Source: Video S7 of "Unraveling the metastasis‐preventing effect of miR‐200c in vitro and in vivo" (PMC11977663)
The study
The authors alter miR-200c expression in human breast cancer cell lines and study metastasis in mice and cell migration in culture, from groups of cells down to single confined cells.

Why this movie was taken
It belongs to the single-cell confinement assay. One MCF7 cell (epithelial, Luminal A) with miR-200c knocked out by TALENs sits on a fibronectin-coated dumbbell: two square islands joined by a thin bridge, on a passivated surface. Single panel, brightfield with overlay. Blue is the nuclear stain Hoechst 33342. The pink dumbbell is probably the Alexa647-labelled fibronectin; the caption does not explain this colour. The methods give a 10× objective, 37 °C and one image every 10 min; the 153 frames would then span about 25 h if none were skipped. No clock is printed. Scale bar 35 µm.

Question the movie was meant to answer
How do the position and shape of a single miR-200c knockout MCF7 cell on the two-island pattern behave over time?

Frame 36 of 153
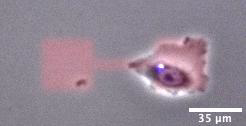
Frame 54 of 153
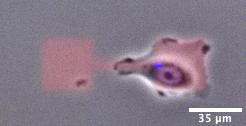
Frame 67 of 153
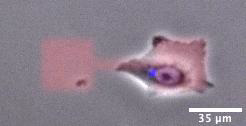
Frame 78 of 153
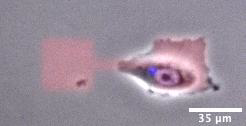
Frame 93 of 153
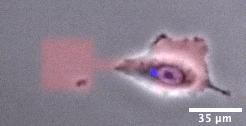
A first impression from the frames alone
Foot spans the whole bridge in bursts and stalls without nuclear translocation or rear release. Seen: the foot holds at about two-fifths of the span, surges around frames 53-54 to about two-thirds, holds for more than 60 frames, then advances to the empty island's near edge. The nucleus never enters the bridge and the rear corners stay occupied. Established: migration needs protrusion coupled to contraction and rear detachment. Inference: loss of miR-200c may favour protrusion without supplying the later steps, possibly through filamins, which are raised in MCF7 knockout clones. A single cell cannot separate genotype from cell-to-cell variation.

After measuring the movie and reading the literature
Cell reaches across bridge but stays put
Over about a day, one breast cancer cell labelled as lacking miR-200c pushed a thin arm across a narrow bridge in three spurts with long pauses, while its nucleus and rear stayed on the home island; one wild-type cell did not reach out, but it sat on a differently shaped pattern, so the gene cannot be credited.

What cannot be tested comes first. There is one knockout cell, one wild-type cell, no matched pattern and no force or adhesion marker. The behaviour below is seen; its cause is not tested.

In this movie a single MCF7 cell, labelled miR-200c knockout, sits on one island and sends a thin foot along the bridge. The foot moves in three advances. It rests near 0.2 of the span, steps at about frame 12 to 0.43, steps at frames 50-54 to 0.61, holds for 65 frames (about 11 hours at 10 minutes per frame), then advances at 6 µm/h and reaches the far island's edge at about frame 141. Steps fit better than a line or cubic, though their exact number is not fixed. The jump at 53-54 falls on a brightness change, but the nuclear image is continuous and larger changes do not move the tip, so it is not a splice.

The tip travels 32 µm and the nucleolus 8 µm, only 2 µm of it after frame 54. The rear edge stays within 210-214 px and the home island at least 95% covered. Against a firm 'no transfer', the bridge is fully spanned only for the last 13 frames. In the MDA-MB-231 control, 12 spanning episodes last 1-8 frames; 10 end with the nucleus across, one precedes a crossing, one fails.

The genetic reading cannot be judged. The wild-type cell shows no sustained foot in 161 usable frames; automatic detections in its dark early frames are false. But the two patterns differ: knockout islands 35 µm with a 40 µm bridge, wild-type islands 41 µm with a 57 µm bridge. The ratio differs too, so a wrong scale bar cannot explain it. The knockout bridge also appears wider, less securely because its image is blurrier. The paper's 1.3x MCF7 pattern matches the wild-type movie, not this one. A shorter exit from a smaller island could itself favour a foot. A published model supports bridge-directed polarity in basin-filling cells, but predicts that such cells hop, so it does not explain the stall. Filamins are raised in knockout clones; nothing here tests them.

The paper reports that neither MCF7 line hops and shows nine flat nuclear traces per line. Nuclear tracking cannot see feet, and the authors' inference of reduced protrusion does not fit this one cell. What remains new is small: one stepwise, non-productive span, and a warning that this wild-type/knockout movie pair is not geometry-matched. The deciding test is to count feet in the paper's 62 wild-type and 44 knockout recordings, sorted by pattern.

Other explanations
1. Loss of miR-200c raises protrusion without later steps (about 0.15). For: foot in 1 of 1 knockout and 0 of 1 wild-type cell; FLNA 1.31x, FLNB 1.41x, TPM1 1.93x up and more migratory KO clones; more KO than wt cells entering the scratch (Fig. S3C). Against: n=1 each, unmatched patterns, filamin not imaged; scratch closure not different (Fig. S3A).
2. Cell-to-cell variation unrelated to genotype or pattern (about 0.2). For: one cell each. Nuclear traces cannot reveal feet, so nothing excludes it.
3. Slow crossing cut off by the movie's end (about 0.1 as the full account). For: 13 frames after full span; nucleus still drifting slightly toward the bridge. Against: the control's spans last 1-8 frames, though that is another cell line; the paper reports no MCF7 hopping.
4. Drift, splice, brightness or debris: excluded for the plateaus; single-frame spikes at 7 and 12 may be debris or ruffles.

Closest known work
Nearest: PMC11977663 (source, opened). Same assay and cell, no hopping. Left as new: the stepwise bridge-long foot in one non-hopping knockout cell, and the mismatch of the two MCF7 patterns.
PMC12392504 (opened): model of two-state patterns; bridge-directed polarity in basin-filling cells, MCF10A bistable. No nucleus in the model; no long fixed-rear span in the passages read.
PMC11062138 (opened): 1D-lane review; spread steady-length state and spontaneous state switches. Same kind of long-lived spread state, on lanes.
PMC6867627 (opened): miR-200c induction lowers microlane motility and FLNA. No dumbbell in the passages read.
PMC5931999 (opened): MCF7 KO proteome, FLNA/B up. No foot measurement in the passages read.
PMC8963884, PMC7153896, PMC11338266: abstracts only.

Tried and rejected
Drift, duplicates, hidden gap at 53-54, brightness steps: rejected. Smooth growth: worse than steps. Rear-edge trackers of checks failed; replaced by a check. The foot tracker mirrored onto wild type gives false long 'feet' in 6 frames between 10 and 20 (0.27-0.69 of span) where the picture is dark; the images show no foot there. Frame 85 (0.15) is a small one-frame grey object or ruffle at the mouth. So the wild-type negative rests on images plus tracker, not tracker alone. Blue spot as nucleus: rejected, it is beside the nuclear body. Searches for failed nuclear transfer after spanning found no direct precedent; a search for the published dumbbell protrusion-polarity study did not return it, so the literature check is incomplete.

